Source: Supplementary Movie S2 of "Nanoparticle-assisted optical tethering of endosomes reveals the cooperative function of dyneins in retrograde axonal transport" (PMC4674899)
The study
The authors grow dorsal root ganglion (DRG) neurons in microfluidic chambers, apply fluorescent cargo to the axon terminals, and film the endosomes that take it up inside living axons. Transport from the terminals towards the cell bodies is driven by the motor dynein. They ask how dyneins work together on such small cargos.

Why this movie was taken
The text cites it with Movie S1 for the basic description of endosome transport. Imaging is by oblique laser illumination, in axon segments hundreds of microns from terminals and cell bodies. Bright spots are fluorescent endosomes; axons and microtubules carry no label of their own. The label is probably particles coated with wheat germ agglutinin (quantum dots, or iron oxide nanoparticles at low laser power), but the caption does not say which. Single greyscale panel, 324 frames, no printed clock. Frame rate and scale bar length are not stated for this file; the paper gives a field of view of about 85 µm.

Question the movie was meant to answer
How do the labelled endosomes move in the axons over time, in what direction, and how steadily?

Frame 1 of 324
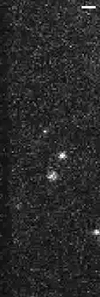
These DRG axons carry cargo swallowed at their terminals back towards cell bodies that lie hundreds of microns away. Wheat germ agglutinin binds sugars on surface glycoproteins, so the probable label enters by endocytosis and ends up enclosed in endosomes. In axons generally, microtubules point their plus ends towards the terminal, so dynein, which walks to the minus end with its partner dynactin, pulls these endosomes towards the soma; kinesins bound to the same cargo can oppose it. A small endosome has room for only a few dyneins, and each motor is weak and detaches easily, so the steadiness of a run and its pauses or reversals should report how well the motors work as a team.

At this moment the axons hold only a handful of labelled endosomes: three near mid-field, one at the edge and perhaps a fainter one. Having been fed at the terminals, they have presumably already travelled far to reach this segment. They differ in brightness and spread, probably through different label loads or, for the broadest, clustering or a position out of focus. The unlabelled axon tracks are invisible, and a single frame cannot show which endosomes are moving or which way the soma lies.

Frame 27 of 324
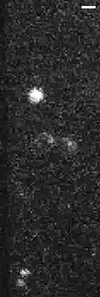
Dynein is probably driving these endosomes in one shared direction, but each at its own pace. Every one that can be followed advances toward the end of the field opposite the scale-free lower edge, presumably the soma side, with no clear reversal. The endosome first seen at the lateral edge goes farthest, roughly 25 µm if the field's long side is 85 µm. The brighter of the mid-field pair creeps, then about doubles its pace; its neighbour is almost still at first, then follows. A new arrival from the presumed terminal side stalls for much of the interval and resumes only as another comes in behind it.

Such different behaviour at the same moment argues against stage drift. Slow phases might reflect obstacles, opposing kinesins or few engaged dyneins, and faster ones a better-engaged team, but motor number is not visible here. The brightness swings, probably focus or blinking, do not measure cargo loss. The smallest spot noted earlier cannot be followed and may have been noise.

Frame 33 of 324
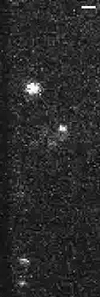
Dynein-driven transport continues in the same direction, but each endosome keeps its own rhythm. The brightest advances in small, fairly even steps, about 2 µm in all on the 85 µm scale. One of the two dimmer mid-field endosomes covers roughly 4–5 µm, fastest at the start and then slowing; its neighbour barely advances and fades until it is hard to locate, so its slight apparent backward shift is not evidence of a reversal. Near the presumed terminal side, the leading endosome creeps and then speeds up, gaining about 3 µm, while the one behind it stays put and the gap widens. Frames 29 and 30 look identical, so that shared standstill is probably a repeated frame rather than a pause.

One endosome halting while another just ahead runs on points to control at the level of the individual cargo or its track. The halted endosome might be tethered, held by an obstacle, or short of engaged dyneins; these frames cannot tell which.

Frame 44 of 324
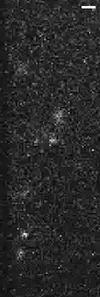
The stalled endosome near the presumed terminal side has restarted, so whatever held it was temporary. It stays put until about frame 35, then runs about 8 µm, slightly more than the 7.5 µm covered by the endosome ahead, and the gap begins to close. Its dyneins may have re-engaged or an obstacle may have cleared; a permanent tether is now unlikely.

The leading mid-field endosome barely moves at first, then speeds up, gaining about 3.5 µm. A fainter one just behind follows it, and by the end the two are hard to separate; they may share an axon, but merging of their signals does not show fusion. Two dim endosomes beside them stay nearly fixed, so run and pause still coexist within a few microns.

The brightest endosome advances about 5 µm while its signal collapses, probably from leaving focus or label blinking rather than cargo loss. No clear reversal appears, and the identical frames 39 and 40 are probably duplicates.

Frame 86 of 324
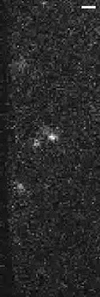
One endosome now makes the longest sustained run of the movie so far, while others hardly move. The leading mid-field endosome accelerates after frame 44, holds a fairly even 5.5–7.5 µm per seven frames and covers about 30 µm to the presumed soma-side edge by about frame 79, with no visible pause or reversal. Its dyneins are probably working as a well-engaged team on a clear track, where a detached motor can rebind while others hold on. A weak signal persists at the edge at frame 86, so it may have slowed there, or another endosome may be present.

The previously stalled endosome near the presumed terminal side runs, slows, runs again, then stops within 1 µm from frame 73 to about 85, at the place where a faint endosome had been sitting. A local obstacle could explain this, but so could motor loss.

The endosome ahead of it runs on for about 9 µm to frame 57, then dims. A spot that appears on the extension of its path about ten frames later is probably the same endosome; it closes on the brighter mid-field straggler until about frame 75 and then slows to a creep just behind it. The straggler and the broad, dim endosome further somaward each advance about 1 µm at most.

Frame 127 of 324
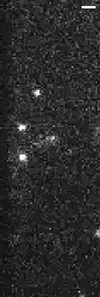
The endosomes now alternate long runs with arrests, and two show small backward shifts, the first plausible reversals so far. The endosome that had been creeping nearest the presumed terminal side escapes its slow phase and runs about 18 µm, at a fairly even pace, up to frame 107. It then stops and slips back about 1 µm by frame 127, while the nearly fixed straggler beside it shifts much less, so stage drift alone does not explain this. Kinesin pulling, dynein backstepping or elastic recoil could each do so.

The spot behind the straggler proves independently mobile, gaining about 15 µm in uneven bursts before slipping back slightly after frame 117. An apparent newcomer starts at frame 103 exactly where the faint endosome had lingered, so it is probably that endosome coming into focus and restarting. It advances about 9 µm towards the halted one, perhaps in the same axon. Two endosomes held at one place and then released hint at a local obstacle there.

The straggler remains arrested and dims. The broad endosome ends its long halt at about frame 96 and runs roughly 8 µm by frame 103, then is lost at the lateral edge. Fresh signals at the edges by frame 127 suggest continued supply.

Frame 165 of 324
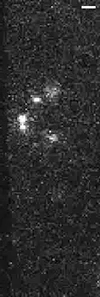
The axons now show bidirectional transport. The endosome that had just slipped back continues backward about 1.5 µm to frame 133, regains about 4 µm by frame 146, then retreats by about 4.5 µm, gradually at first and fastest at frames 160–162, while the straggler stays fixed. That excludes stage drift and makes brief recoil an unlikely cause; kinesin pulling is the likelier one, though dynein backstepping remains possible.

The newcomer advances, hesitates at frames 130–140, then runs into the halted endosome. Their signals merge at frames 150–163 and separate by frame 165, one at the old arrest site and a brighter one about 2 µm ahead. The brightness suggests that the newcomer passed, but the halted endosome may have restarted while the newcomer stopped. Either way, the site is no absolute block, and lasting fusion is unlikely.

The faint lateral arrival probably travels about 40 µm with no obvious pause, passing the arrested straggler. Another follows from the presumed terminal edge and runs nearly 30 µm, slowing abruptly at about frame 162. Dynein-driven supply therefore continues alongside arrest and reversal.

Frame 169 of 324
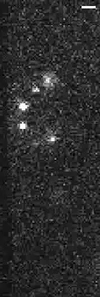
The brighter endosome of the recently merged pair pulls clear, while its partner stays at the old arrest site. It advances about 3.5 µm somaward and the partner under 0.5 µm, so the close encounter produced no lasting attachment. The bright one staying bright as it leaves favours the newcomer having passed, though an exchange of roles is still possible. The partner's standstill is therefore probably a matter of its own motors or a local hold, not a barrier across the axon.

The endosome just ahead, probably the one that had been retreating, now gains about 3 µm somaward, so dynein seems to have regained control and the backward phase was temporary. The broad, diffuse cargo beside it, probably the lateral arrival, gains a similar distance. The straggler hardly moves, which excludes stage drift.

All three movers make their largest step between frames 167 and 168 and slow afterwards. With frames 165 and 166 identical, this shared burst probably reflects uneven frame timing rather than coordinated motors.

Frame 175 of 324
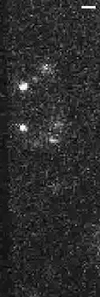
The brighter endosome of the separated pair keeps running somaward, about 5.5 µm, with no visible pause or reversal in its signal, so its dyneins are probably well engaged. Its partner stays behind and the gap roughly doubles to nearly 12 µm, which again shows a local arrest. The partner and the straggler both slip back by about 0.5 µm; a matching shift of that size is probably slight drift, not kinesin-driven reversal.

The smaller endosome ahead and the diffuse cargo beside it each advance about 3 µm, so recovery from the earlier retreat continues. The smaller one fades, probably through focus or blinking.

Beside the straggler, a dim, diffuse cargo emerges from about frame 173 and moves somaward, reaching some 4–5 µm ahead. It may be passing in a neighbouring axon or on another track, so movement continues past the arrested straggler.

Frames 169 and 170 look identical, and several movers jump together at 173–174, so frame timing is probably uneven again.

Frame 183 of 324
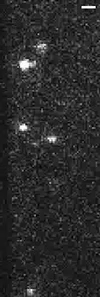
Dynein-driven runs continue somaward past endosomes that stay arrested, and the two bright ones now represent these opposite states. The brighter member of the separated pair covers about 6 µm with no visible pause or reversal, although its steps shorten towards the end. Its former partner and the straggler move less than 0.5 µm, so the gap between the pair grows to about 18 µm. Local arrest, rather than a shared change in the axons, still fits best.

The diffuse cargo ahead also gains about 6 µm, and the dim cargo that had emerged beside the straggler advances some 4–5 µm by frame 182 before fading. The smaller endosome fades after frame 177, but a weak trace continues on its line and a signal beside the bright runner at frames 182–183 is probably the same endosome. The runner has therefore drawn level with it, a few microns to one side, probably on another track; the two signals lie side by side and show no fusion.

A newcomer is clear at the presumed terminal edge from frame 178 and creeps about 1 µm, so supply continues. Frames 175 and 176 look identical, so that standstill is probably a duplicate.

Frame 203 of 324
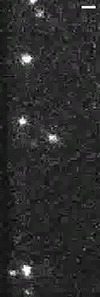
Two endosomes exchange states: the long-running bright one stalls, while its arrested former partner restarts. The runner advances about 2 µm to frame 190, slips back roughly 2 µm between frames 193 and 198, then recovers about 1.5 µm. Its former partner, which had drifted about 1 µm backward, jumps some 2.5 µm somaward between frames 195 and 200, then stops, so its arrest was reversible. The two move in opposite directions at the same moment while the straggler hardly moves, so drift does not explain either shift. Transient kinesin pulling or loss of dynein engagement might explain the runner's slip.

The endosome beside the runner pulls ahead and covers about 18 µm, passing the diffuse cargo, which slows after frame 190. They keep a sideways separation, so they probably use different tracks or axons.

The terminal-side newcomer gains about 6 µm, with two more arrivals near it. Another faint cargo, nearly still until frame 189, advances about 9 µm towards the straggler by frame 196; its signal then cannot be separated, so passage or stopping is unresolved.

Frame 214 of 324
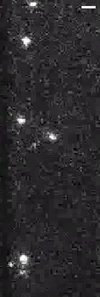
Dynein-driven movement resumes in the bright runner, which had stalled, while its former partner and the straggler remain arrested. The runner creeps until frame 207, then gains about 4 µm by frame 212 and slows again, so its stall was a reversible loss of progress, probably weak motor engagement or opposing kinesin.

Near the presumed terminal side, the brightest arrival shows the opposite: its steps shrink from about 1.3 µm to nothing, and it halts from frame 210. The endosome behind it keeps going, gaining 5–6 µm and closing the gap from about 6 to 4 µm; they line up and may share an axon, which will test whether the halted one blocks the track. The cargo beside them waits until 207, then moves about 2.5 µm.

At the presumed soma edge, the diffuse cargo apparently leaves, while an endosome there shifts back about 1 µm after frame 209, a possible brief reversal. The shared jump at 207–209 may partly reflect uneven frame timing.

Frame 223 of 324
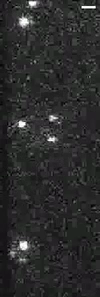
Dynein-driven transport resumes near the presumed terminal side, where the halted bright arrival restarts after frame 215 and gains about 4 µm. The endosome behind and the cargo beside it advance 3–3.5 µm at a similar pace, so the gap to the follower stays near 4 µm. The halt was therefore reversible, but because the follower never caught up, whether one endosome can block another remains untested. Their matched pace could reflect similar motor engagement or a shared track, though it does not show coupling.

The long runner covers about 5.5 µm unevenly, slowing around frames 217–219. Its former partner slips back about 1 µm and the straggler about half as far. Such unequal shifts need not be stage drift; each arrested endosome may simply have some slack on its track.

A second cargo separates from the straggler's signal by frame 217 and ends about 6 µm ahead. It may be the one that merged there around frame 196, suggesting a pause and then passage. Frames 220 and 221 look identical, so the larger steps by frame 223 probably owe something to timing.

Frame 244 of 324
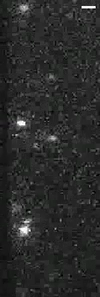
Near the presumed terminal side, the movie now shows what happens when one endosome meets a halted one. The bright arrival gains about 4 µm by frame 233 and then stops. Its follower keeps coming, closing the gap from about 4 to 3 µm until their signals merge at frames 237–241. By frame 244 a dimmer endosome appears about 2.5 µm ahead, with the bright one still at the arrest site. The follower has probably passed, although the merged phase hides their identities. If they share an axon, the arrest is local to that cargo rather than a full roadblock; the follower may have switched microtubules. The diffuse cargo beside them also runs past, gaining about 14 µm.

Dynein-driven runs continue elsewhere: the endosome that separated from the straggler covers some 12 µm without a visible reversal while dimming. The long runner gains about 4 µm and nearly stops near the soma-side edge, as its neighbour leaves. The straggler and the runner's former partner stay arrested, and so does the faint signal beside the straggler, which has kept its place since the early frames and may be a dim, immobile endosome.

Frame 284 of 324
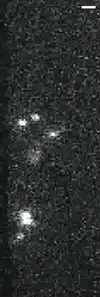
Dynein-driven runs continue past the two arrested mid-field endosomes, and pauses prove reversible elsewhere. The dim endosome that had separated from the straggler gains about 12 µm by frame 254, halts until about 268, then runs some 8–9 µm to the soma-side edge. The long runner stays stalled to frame 251 and has almost left by 257. Such clean restarts suggest that dyneins re-engage or a local hold releases.

Near the presumed terminal side, the bright endosome stays halted until about frame 271, then advances 2–3 µm by 280. A bright newcomer gains 17–19 µm, covering more ground in each successive interval, and their signals nearly merge by 284. Because the halted one restarted first, contact did not release it. A fainter cargo beside the newcomer runs, stops at 271–277 and is overtaken, probably on a separate track.

The diffuse cargo gains about 14 µm, slowing at the end. Another endosome emerges beside it at about frame 270 and runs some 11 µm to reach the arrested pair by 284. It is probably the earlier passer, lost around 257, since a steady run would bring it there; the faint static signal beside the straggler keeps its place and is not its source.

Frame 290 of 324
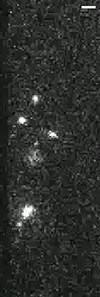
Dynein-driven transport carries one endosome cleanly past the arrested pair. The one that reached them by frame 284, assuming it is the same endosome, gains about 5.5 µm somaward in near-even steps of just over 1 µm, apart from a shorter step at 287–288. Frames 288 and 289 look identical, so the standstill there is probably a duplicate. Of the arrested pair, one creeps about 0.7 µm and the other hardly moves, so its neighbour's passage releases neither.

The diffuse cargo, which had been slowing, now stays in place, so its run has ended in a pause.

Near the presumed terminal side, the bright newcomer and the once-halted endosome share one elongated signal whose centre creeps forward about 1.5 µm. Its second lobe trails at frame 284 but lies ahead and slightly to one side by 287–290, so the newcomer has probably begun to slip past rather than stop behind its neighbour; the overlap hides which is which, and fusion is not shown. The fainter cargo behind restarts, gaining about 3 µm mostly by frame 287, and then slows.

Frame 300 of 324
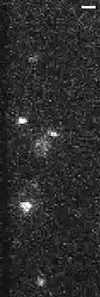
Dynein-driven transport separates the two endosomes whose signals had merged near the presumed terminal side, so lasting fusion is unlikely. By frame 292 a dimmer endosome sits about 2.5 µm ahead of the bright one. A faint, spread-out signal continues somaward to about 6 µm ahead by frame 300, while the bright one creeps little more than 1 µm. Their overlap hides which was the newcomer. The fainter cargo behind stays put until about 293, then closes in, and its signal merges with the bright one's by frame 300, so whether it stops or passes is unresolved.

The endosome that passed the arrested pair covers another 11 µm at about 1 µm per frame without visible reversal, suggesting steady dynein engagement; it dims, probably through focus. The diffuse cargo restarts after 293 and gains about 3 µm, so its pause was reversible. The arrested pair stays put, while a new arrival enters from the presumed terminal edge. Frames 292–293 and 297–298 are probably duplicates.

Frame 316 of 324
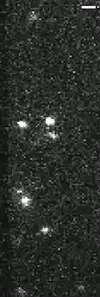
Dynein is moving the diffuse cargo out of its slow phase and past an arrested mid-field endosome. The cargo merges with that endosome's signal at frames 305–308, then emerges as a compact, bright spot about 4 µm beyond, having gained roughly 7 µm before slowing. Its sharpening is best explained by entry into focus, which supports the earlier guess that it was out of focus. The dimmer endosome stays at the arrest site, so the encounter shows neither capture nor release.

The endosome that passed earlier gains another 12 µm, and the latest terminal-side arrival runs nearly 15 µm at an almost constant pace, suggesting well-maintained dynein engagement. The other arrested endosome slips back about 1 µm between 305 and 308; slight drift, recoil or opposing kinesin remain possible.

The bright terminal-side endosome creeps under 2 µm. A faint spot just ahead from 308, nearly static, may be the cargo that merged there, now past but paused. Further arrivals at the terminal edge show continuing supply.

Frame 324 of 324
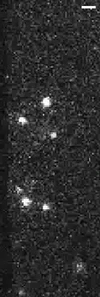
Dynein-driven transport continues to the last frame, with running and arrested endosomes still side by side. The formerly diffuse cargo gains about 5.5 µm somaward at a fairly even pace, so its slow phase was temporary. The endosome it passed stays put, while the other arrested one regains about 1 µm. This recovers its earlier backward slip without matching movement in its neighbour, so recoil or a brief tug between motors now seems likelier than drift. A faint signal appears beside it at frame 319, merges with it, then fades; a dim cargo crossing focus could explain this, but neither passage nor fusion is shown.

The terminal-side arrival gains about 6.5 µm in less even steps, drawing alongside the halted bright endosome, and a newer one gains about 6 µm. The endosome near the soma-side edge advances about 2 µm, then is lost before visibly exiting.

Overall, transport is strongly biased somaward but interrupted by reversible pauses and occasional reversals specific to individual cargos. Frames 320 and 321 are probably duplicates.

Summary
DRG axons carry cargo taken up at their terminals toward the cell bodies inside endosomes that dynein probably pulls along unlabelled microtubules. Frame numbers serve as times, and distances assume the field is 85 µm long. From the start most moving endosomes travel one way, presumably somaward, each at its own pace. One stalled near the terminal side restarts around frame 35, and another covers about 30 µm in frames 44–79 without a visible pause. One mid-field endosome is arrested from about frame 30 and a second from about 107; those two sites stay occupied to the end, the first wandering about 2 µm and the second up to about 3.5 µm. Another halts further somaward at frames 44–95, then runs off. One endosome retreats about 4.5 µm in frames 146–165, then probably recovers. A long runner stalls around frames 190–207, slipping back about 2 µm, and resumes. Meanwhile others pass the arrested pair, notably at 150–183 and 284–300. Near the terminal side, an arrival halts, restarts and halts again (frames 210–271). New endosomes keep arriving, so running and arrested cargo coexist to frame 324.

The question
The movie answers partly. Direction is consistent: nearly all net movement is toward one end, shown best by frames 44–79, 165–183 and 284–300. That this end is the soma is inferred from feeding at the terminals, because neither end is visible. Steadiness varies by cargo and over time: some runs are nearly even (about 1 µm per frame at 290–300), while others include reversible stalls (190–207, 210–215) or long arrests. Clear backward movement is rare, best seen at 146–165 and 193–198. Real speeds cannot be given without the frame rate, and because roughly one frame in four or five repeats the one before, single-frame pauses and jumps are unreliable. Motor numbers are not visible.

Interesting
First, two mid-field sites hold endosomes from about frames 30 and 107 to 324 while others pass within microns, and nearer the terminal side two endosomes sit at one place and leave it in turn (about 85 and 103). This could mean local tethering, a microtubule end, where other axonal vesicles are known to pause (PMC7873188), or lost dynein activity. The arrest is fairly certain, though one occupant's identity is uncertain after the merger at 150–165; the cause is unknown. Labelling microtubules and dynactin, or pulling the arrested cargo with an optical trap, would test it.

Second, endosomes meet halted ones and their signals separate again (150–165, 237–244, 305–316). If they share an axon, movers may switch microtubules or squeeze past. I am moderately sure of passage but unsure of the shared axon. Two-colour cargo with an axon membrane label would decide.

Third, one endosome retreats at 146–165 while a neighbour stays fixed. Kinesin is likelier than recoil, though dynein backstepping remains possible; I am moderately confident that the reversal is real. Acute kinesin-1 inhibition should make such retreats rarer.

